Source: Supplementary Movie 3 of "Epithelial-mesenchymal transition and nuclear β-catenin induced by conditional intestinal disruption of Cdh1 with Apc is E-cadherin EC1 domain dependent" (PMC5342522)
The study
The authors delete the genes for the adhesion protein E-cadherin (Cdh1) and the tumour suppressor Apc in mouse intestine and in cultured intestinal adenoma cells, and examine tissue structure, cell behaviour and β-catenin.

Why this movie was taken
It is the experimental movie. Organoids come from adenomas that already lack Apc and carry floxed Cdh1 (Apc Δ/Δ Cdh1 fl/fl Lgr5CreERT2). They were treated with an adenovirus expressing Cre recombinase and GFP, meant to delete Cdh1, and grown in matrigel on glass. Other movies show organoids with normal Cdh1 given the same virus, and an EDTA control. The single greyscale panel is transmitted light; no fluorescence is shown. The methods give a 10x objective and an image every 2 min over 24 to 72 h; this movie's exact duration is not stated. No clock or scale bar is visible.

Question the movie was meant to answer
How do the shape of the organoids and the behaviour of their cells change, if at all, over time after Cre virus treatment?

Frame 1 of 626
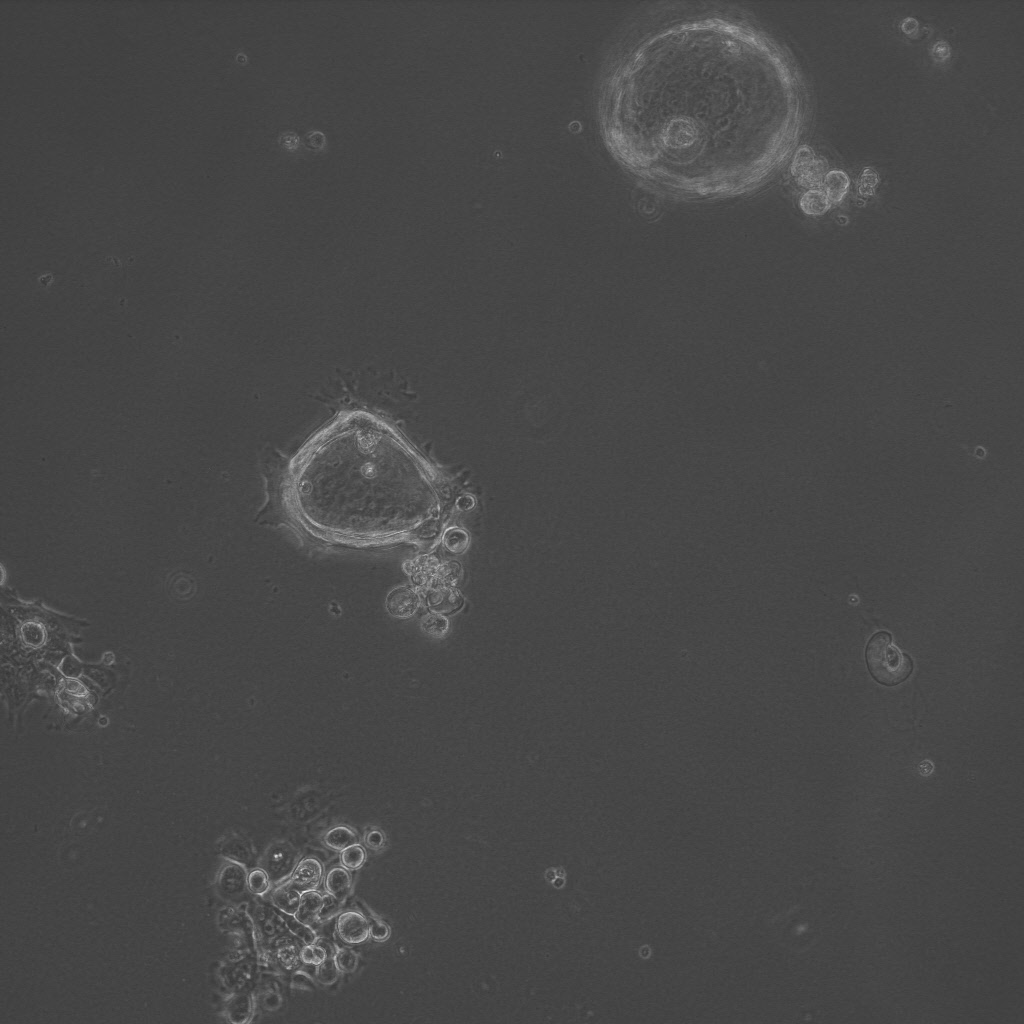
These are adenoma organoids, hollow balls of epithelium one cell layer thick around a fluid-filled lumen. Without Apc, the β-catenin destruction complex fails, so Wnt target genes stay on, and such organoids typically grow as round cysts rather than budding crypts. E-cadherin normally binds neighbouring cells together at adherens junctions, where catenins couple it to actin, letting the wall seal the lumen and bear tension. It also holds β-catenin at the membrane. Cre should delete Cdh1, testing whether the epithelium can stay together without it; existing protein must first turn over, and infection may be patchy.

The field is already mixed. The largest cyst keeps a smooth, round wall, suggesting intact cohesion and probably a pressurised lumen. A smaller cyst still encloses a lumen, but its outline is angular and thin, ragged protrusions surround it, as if cells at its base are gripping and pulling on matrix or glass. Rounded cells cluster beside both cysts, and two other groups are loose, with rounded cells above flatter, spread ones. These could be Cdh1-deleted cells losing adhesion, but fragments from organoid preparation, dying cells or virus toxicity would look similar. Recombination cannot be seen here, and the time since infection is not given.

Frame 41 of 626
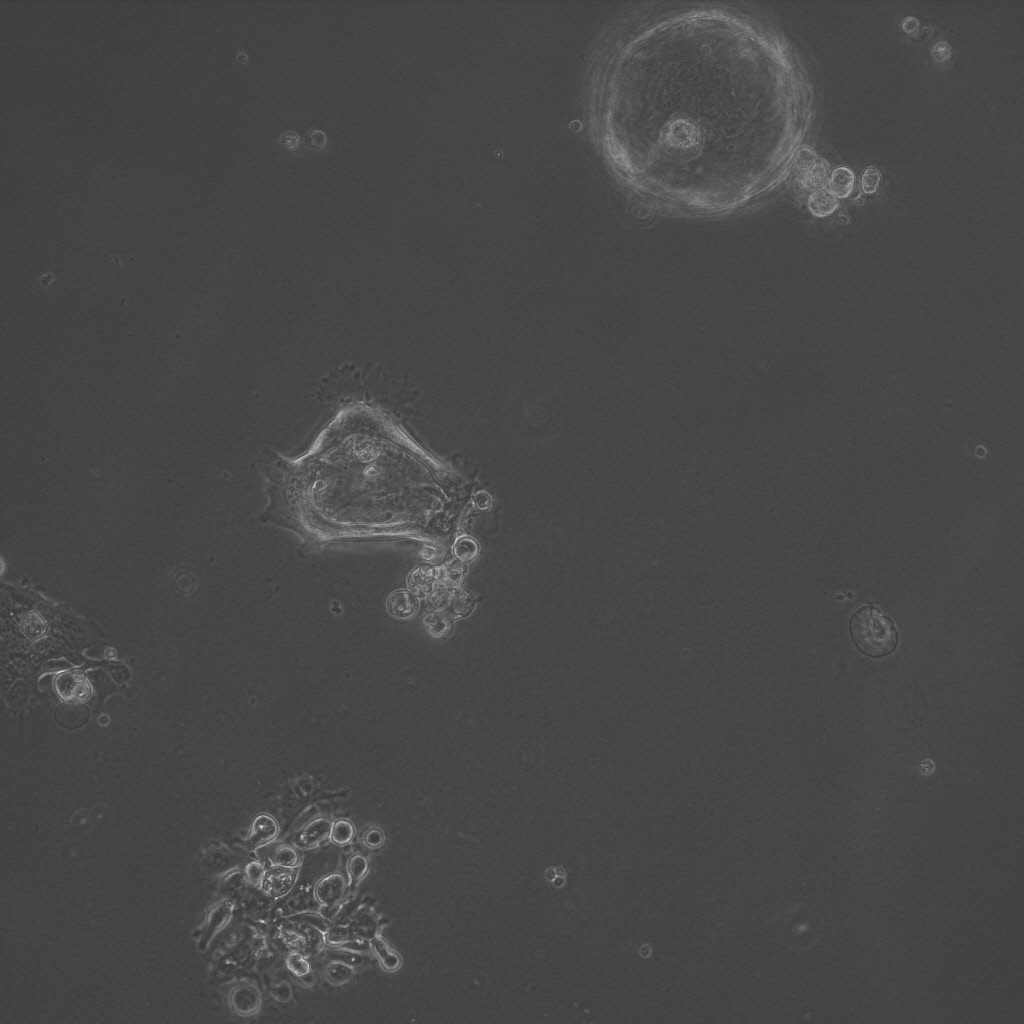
The smaller cyst is changing from a pressurised ball into a spreading, adherent epithelium. Its wall now bows inward between corners that reach into the matrix or glass, and a flat skirt of cells has widened on one flank while the lumen border has become less distinct. Inward-curving edges between anchored points suggest actomyosin tension pulling against integrin adhesions, with too little lumen pressure to round the wall. The wall still holds together, so this is flattening, not dispersal.

In the loose group, rounded cells shift position, swap neighbours and stretch into pear or dumbbell shapes, yet stay clustered. That movement makes simple debris a less likely explanation for this group, and fits weak cell-cell adhesion with remaining attachment to matrix or neighbours. The largest cyst stays round and its outline widens slightly, probably from fluid entering the lumen, though focus may contribute. Such different neighbours fit patchy Cdh1 loss, but also differing substrate contact; this interval cannot separate them.

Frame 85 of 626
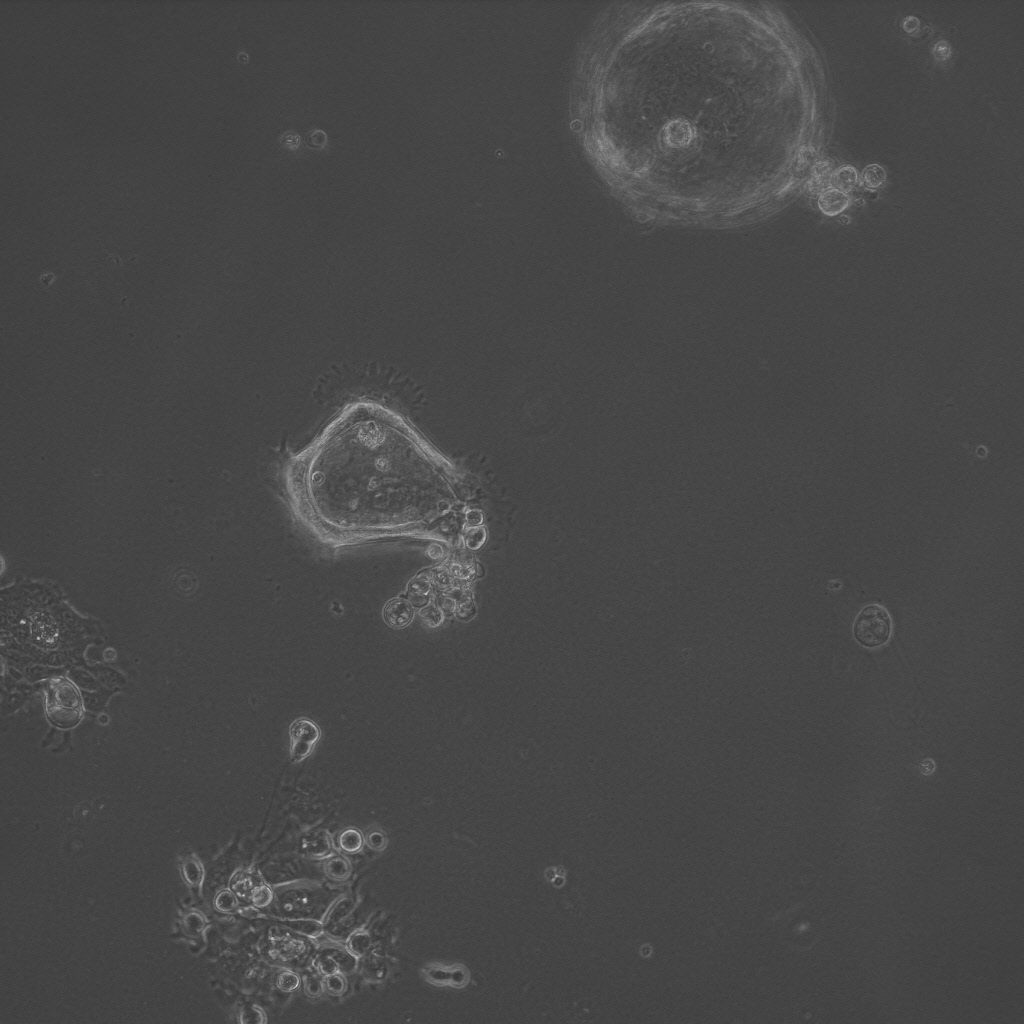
Single cells are now leaving the loose group, so its cells do more than shuffle: they can break contact and migrate. One pear-shaped cell first stretches while still joined to the cluster, then moves away broad end first, trailing a thin tether that probably is a retraction fibre, membrane still stuck to matrix or former neighbours. Its slow start and faster escape suggest that remaining adhesion was the brake. A dumbbell-shaped cell also separates on another side. It held that waist while travelling, which fits squeezing through matrigel better than division. Weak junctions after Cdh1 loss would allow this, but deletion in these cells remains unproven.

The smaller cyst corrects my earlier reading of progressive flattening: its flank skirt has drawn back, the wall is rounder there and the lumen border is clearer. Its spreading is therefore reversible, and the epithelium still holds together. The largest cyst widens further without shedding its wall.

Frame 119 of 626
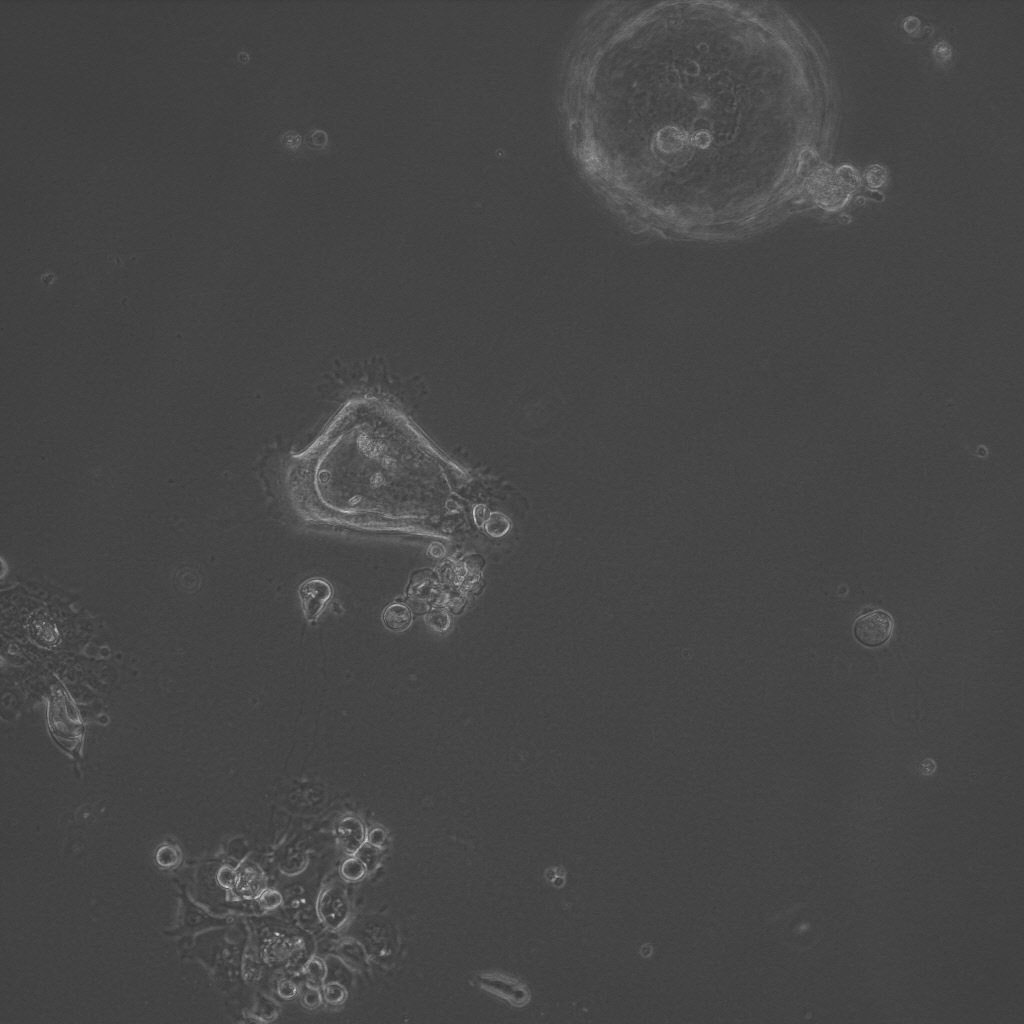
The escaped cell is now migrating on its own, and its persistence shows that leaving the loose group was more than passive shedding. It keeps nearly the same heading toward the smaller cyst, briefly rounds up, then regains a broad front and narrow rear. The long, thin lines behind it are probably retraction fibres or a track through matrigel; one path cannot show attraction to the cyst. The dumbbell cell also travels farther and becomes a single tapered body, supporting squeezing rather than division. A third cell rounds up and separates from the group's edge, while a large rounded cell in the neighbouring group stretches into a spindle, so cells switch between rounded and polarised states.

The smaller cyst loses a basal corner and its lumen narrows, probably as an anchorage releases under contractile tension. The largest cyst keeps widening with its wall intact, so dispersal remains local, consistent with patchy Cdh1 loss but not proof of it.

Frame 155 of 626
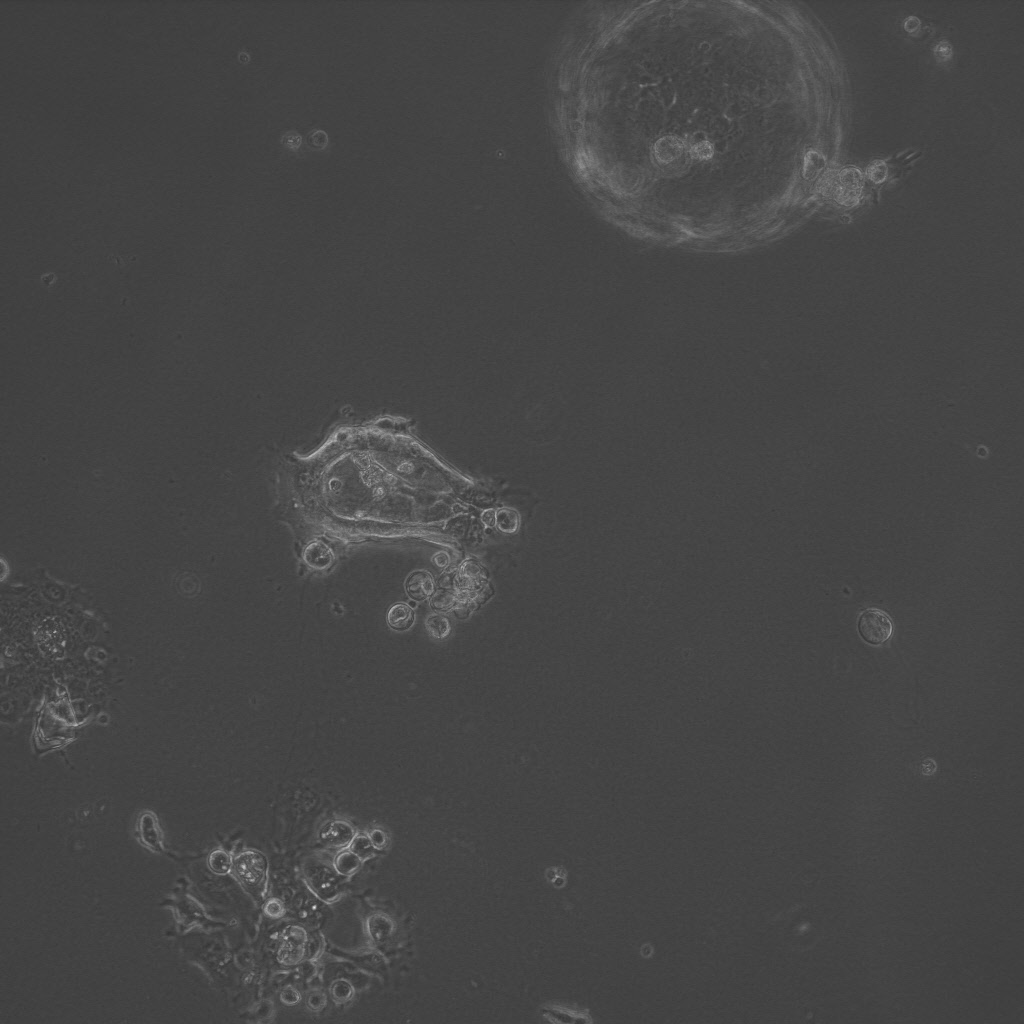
The lone migrating cell has reached the smaller cyst, rounded up and stopped against its outer wall. It covers the last gap quickly, then stays put for the second half of the interval, with its thin track still behind it. It may be held by the wall, by adhesion other than E-cadherin, or by dense matrix; nothing shows it joining the epithelium.

At about the time of contact, the cyst's opposite, peaked side pulls in. The lumen shrinks, and that wall becomes thicker and bumpy, with rounded bulges along its edge. This fits a lost anchorage followed by contraction, perhaps with fluid leaking out, but the wall still encloses a lumen. The timing alone does not link it to the arriving cell.

The third cell from the loose group now polarises: it elongates and moves off, trailing a thin tether, much as the first did. Escape is therefore recurring. The largest cyst keeps expanding, although a cell in the cluster beside it extends finger-like protrusions into the matrix.

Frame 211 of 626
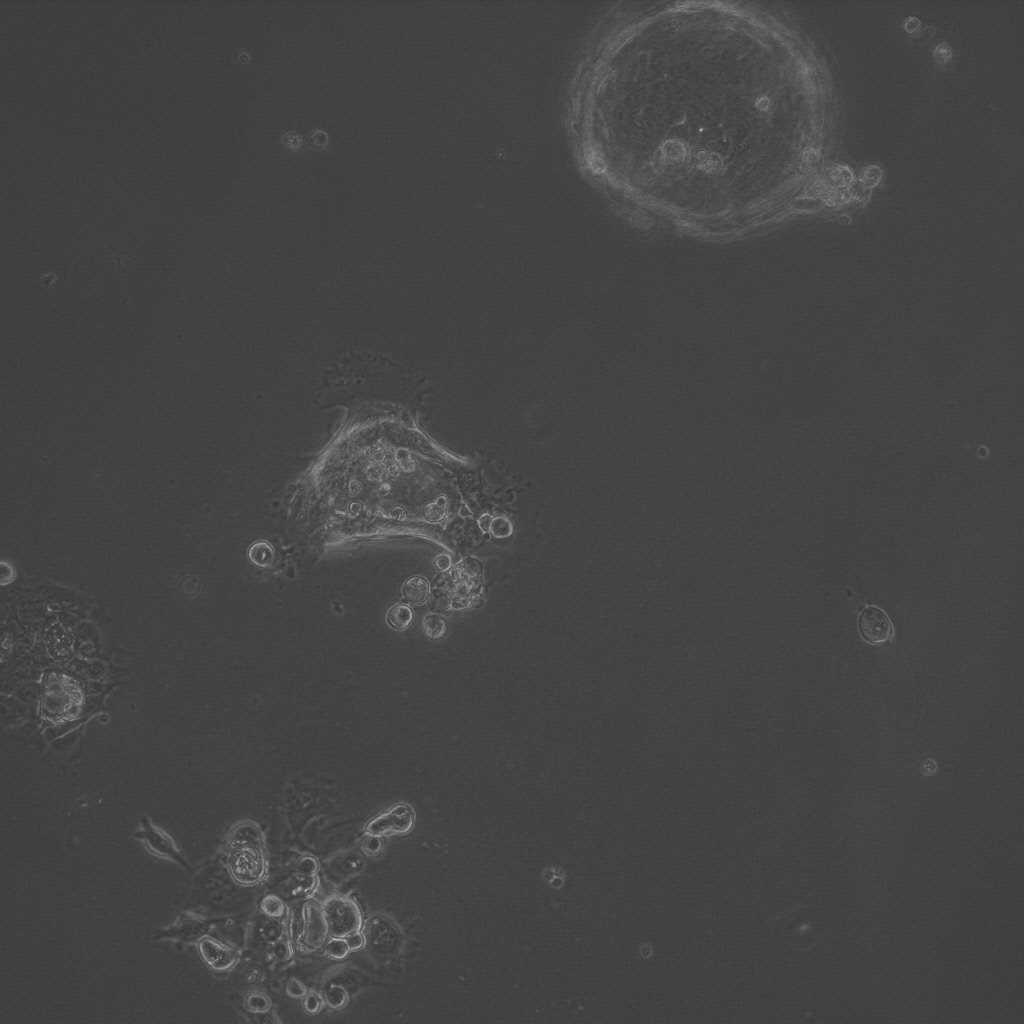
The largest cyst breaks its steady swelling. At about frames 171-175, some 8 min at 2 min per frame, it shrinks by about one-sixth in diameter and its wall looks thicker; it then slowly widens again without recovering its former size. Fast collapse followed by slow refilling fits a brief leak of lumen fluid, resealing, and renewed fluid secretion. Pancreas-derived organoids also inflate, collapse suddenly and re-expand, modelled as rupture under lumen pressure [PMC7903752], so this is not by itself evidence of Cdh1 loss; the recovery argues that the junctions still seal.

The smaller cyst flattens again. Its distinct lumen border fades late, a ragged fringe extends from its peaked side, its lower wall arches inward between anchorages, and more rounded bodies appear inside its lumen. The lone cell sends out protrusions beside that cyst, then moves away and rounds up, so its earlier stop was a pause.

In the loose group, the third cell stalls as a spindle and another cell elongates outward from the opposite side. Two flat cells there round up abruptly. The larger becomes lobed, then closes back into one sphere. The other shows a central bar about 20 min after rounding, cleaves into two bodies, and loses most of its cleft by the end. That order fits mitosis with furrows that regress, though no DNA marker confirms it.

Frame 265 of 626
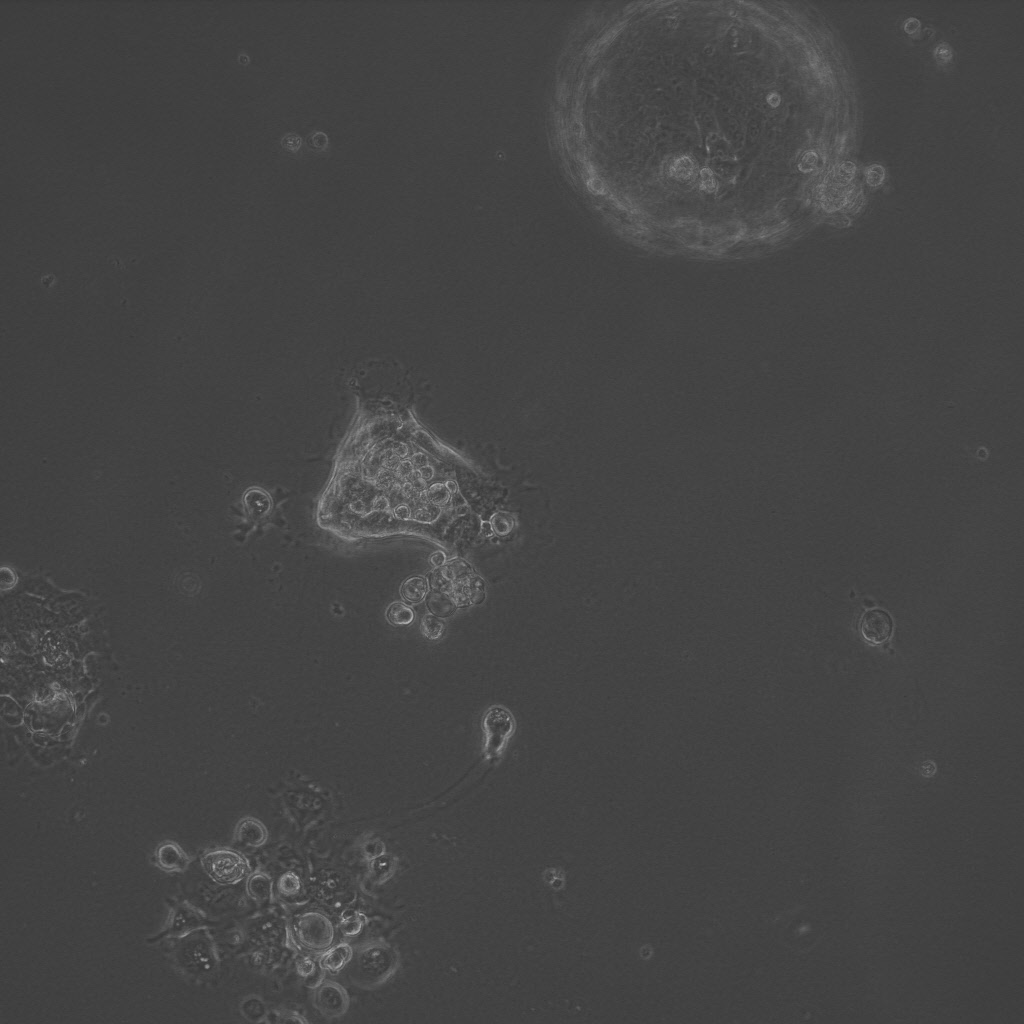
The loose group releases another cell, while the third cell's escape fails. The new migrant is the cell that had elongated on the group's opposite side. It breaks free with a broad front and narrow rear, turns along a curved path and leaves a long, thin track, so it is probably steering with its own protrusions rather than being pushed out. The stalled spindle instead shortens and rounds up near the group, so polarising does not guarantee departure. Nearby, a two-lobed body separates into one smooth and one granular cell; their unlike contents fit neighbours parting better than division.

The two cells that had rounded and furrowed each spread again under one outline. The smaller pair's cleft disappears and a single flat cell takes its place, so its division probably failed and may have left two nuclei, although hidden overlap cannot be excluded.

The smaller cyst contracts again: its outer flank pulls in to a sharp border, its lower corner rounds off, and rounded bodies crowd its interior. These could be bulging wall cells or cells shed into the lumen, but the wall still holds together. The lone cell extends several protrusions nearby but travels little. The largest cyst widens by about one-eighth, supporting resealing and refilling.

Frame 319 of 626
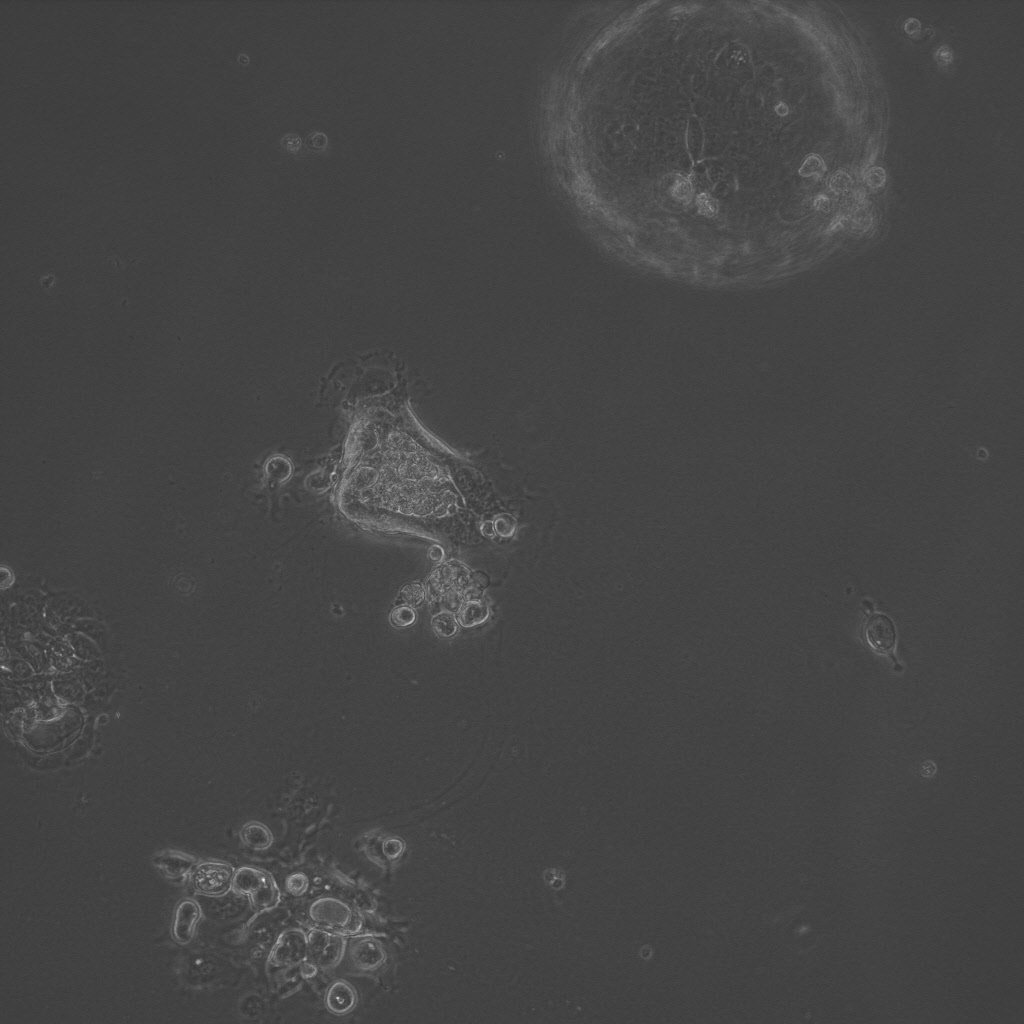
The newest migrant from the loose group crosses the gap and stops against the cell cluster below the smaller cyst. It travels with a broad front and narrow rear, becomes lobed on approach, then rounds up and stays docked for roughly the last quarter of the interval. Residual adhesion, including cadherins other than E-cadherin, could hold it, but the earlier visitor left, so this may only be a pause. Two arrivals make a shared cue or matrix track more plausible, not proven.

In the loose group, an edge cell flattens and tapers outward. A flat cell rounds into a sphere between frames 305 and 307, stays round for about 20 min, then elongates into a bean, as a cell entering mitosis and then anaphase would. An isolated distant cell also grows two opposite processes, so polarising needs no neighbours.

The smaller cyst's flank draws in, its interior fills completely with rounded bodies, and its peak fringe spreads, fitting lumen loss through contraction, shed cells or both. A flat body emerges beside that flank, possibly a wall cell leaving. The largest cyst widens by roughly one-tenth, so its wall still seals.

